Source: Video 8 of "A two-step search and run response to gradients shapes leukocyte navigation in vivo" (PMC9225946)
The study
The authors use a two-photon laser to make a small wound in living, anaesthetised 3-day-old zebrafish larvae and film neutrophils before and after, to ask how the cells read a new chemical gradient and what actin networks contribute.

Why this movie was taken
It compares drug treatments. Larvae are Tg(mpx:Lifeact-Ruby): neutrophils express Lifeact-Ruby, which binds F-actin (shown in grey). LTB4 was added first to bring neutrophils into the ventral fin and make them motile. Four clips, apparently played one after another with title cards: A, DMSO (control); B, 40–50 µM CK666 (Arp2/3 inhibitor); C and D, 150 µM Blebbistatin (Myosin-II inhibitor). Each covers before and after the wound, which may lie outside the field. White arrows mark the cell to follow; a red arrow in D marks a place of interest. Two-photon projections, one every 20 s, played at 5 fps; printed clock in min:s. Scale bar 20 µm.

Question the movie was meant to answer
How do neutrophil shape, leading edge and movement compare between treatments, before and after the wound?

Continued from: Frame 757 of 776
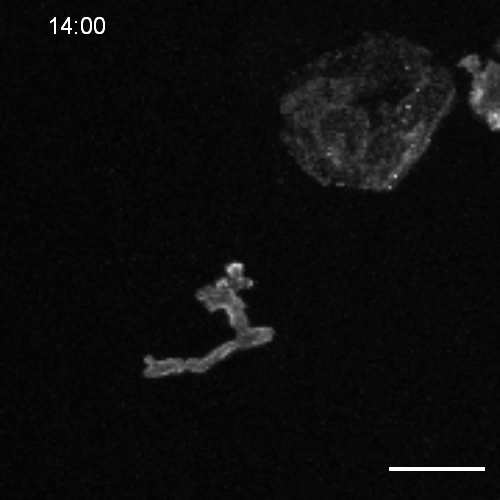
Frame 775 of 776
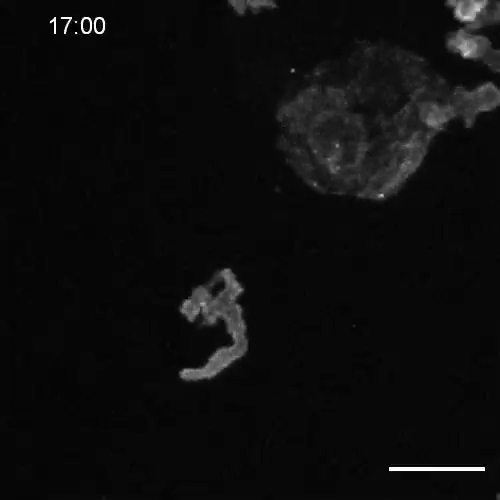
The second Blebbistatin-treated neutrophil completes its repolarisation but makes little headway. The stub of its old rear shrinks into the bend by about 15:20, while the old front follows as a smooth tail, its tip drawing in roughly 8 µm over 3 min. The branched cell thus becomes one curved tube, so retraction again persists, whether through residual Myosin-II, membrane tension or actin turnover.

The new front keeps remodelling without consolidating. A round, F-actin-rimmed knob stands woundward on a thin neck at 15:00–15:40, then gives way to lobes; by 16:40 a similar knob has formed on the flank. At 17:00 the arms seem to enclose a gap, though they may only overlap in projection. The tip stays 22 to 24 µm from the wound throughout. Arp2/3 probably keeps building fronts that weak contractility fails to stabilise.

Other neutrophils collect nearby, and one pushes a rounded lobe over the wound rim, so Myosin-II inhibition does not prevent arrival.

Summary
Neutrophils already made motile by LTB4 crawl by extending and splitting F-actin-rich fronts, choosing one and drawing in the rear, and a wound biases which front forms and wins. The DMSO cell moved at about 7 µm/min before wounding (LW at 05:00) and had already turned by splitting its front. It then stretched to about 35 µm as a beaded chain, freed its rear, chose an arm by 08:00, forked again by 09:00, and reached about 11 µm/min. The CK666 cell crawled at similar pre-wound speed in stops and bursts, with small, lumpy buds. It nearly stalled until 07:00, then closed to about 15 µm from its wound by 09:00. The first Blebbistatin cell made a U-turn by front splitting, stalled for about 3 min after wounding, then poured into a new wound-facing arm. The second was already about 45 µm long at 00:00. After wounding it built a new front from mid-body between 09:40 and 11:40, absorbed its old rear by about 15:20, and at 17:00 was still remodelling some 23 µm away. Probably Arp2/3 broadens protrusions, while Myosin-II helps the rear recoil and one front prevail.

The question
The movie answers this partly. Control fronts are broad, with arms that compete and resolve within about a minute (frames 143–179). CK666 fronts are narrower and knobbly, yet cells still polarise, split and orient to the wound (frames 221–351). In neutrophil-like cells in collagen, CK666 likewise spares crawling but reduces pseudopods and turning [PMC5614560]. Blebbistatin cells have small, subdivided fronts and often long, smooth tails, move somewhat more slowly before wounding, and redirect by growing new protrusions over minutes (frames 393–531 and 573–775). Length alone does not separate the treatments, because the control also stretched, but it recoiled within about two minutes whereas the second Blebbistatin cell stayed over 40 µm long for more than ten. Speed and steering are uncertain: each clip follows one cell, wound distances and directions differ, and inhibition is probably partial, since higher doses slow the cells in a companion movie. Lifeact-Ruby cannot separate branched from linear actin or show contractile force.

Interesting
1. The second Blebbistatin cell's new front began as a thin spike about 5 µm from the F-actin spot left by an absorbed lobe. Both spots coexisted at 09:40–10:40, and only the spike grew (between frames 649 and 757). Nascent sites may compete before one becomes a front. Confidence is high for the two sites, low for competition. Imaging Rac or PI3K reporters across many cells, with wounds on either side, would test this.

2. That cell's blunt rear carried a bright Lifeact-Ruby cap before wounding, at about 1.5–1.9 times the cell average. It fell to about 1.4 by 08:20 and 1.2 by 10:00, starting before the new arm appeared. Rear F-actin may not need full Myosin-II activity, and its loss may precede a change of polarity. Confidence is moderate for the order, low for the cause. Active RhoA and Myosin-II reporters, plus a different Myosin-II inhibition, would help.

3. Under CK666, a rounded lobe with weak Lifeact-Ruby extended beyond an F-actin band at 05:00, then refilled with F-actin within 20–40 s (frames 283–351). This could be a bleb rebuilding its cortex; confined neutrophil-like cells lacking the WAVE complex, which activates Arp2/3, do move by blebs that need Myosin-II [PMC6805013]. Rounded beads in the control and buds under Blebbistatin weaken that reading. Confidence is low. Membrane and F-actin imaging every 1–2 s, with both inhibitors combined, could decide.

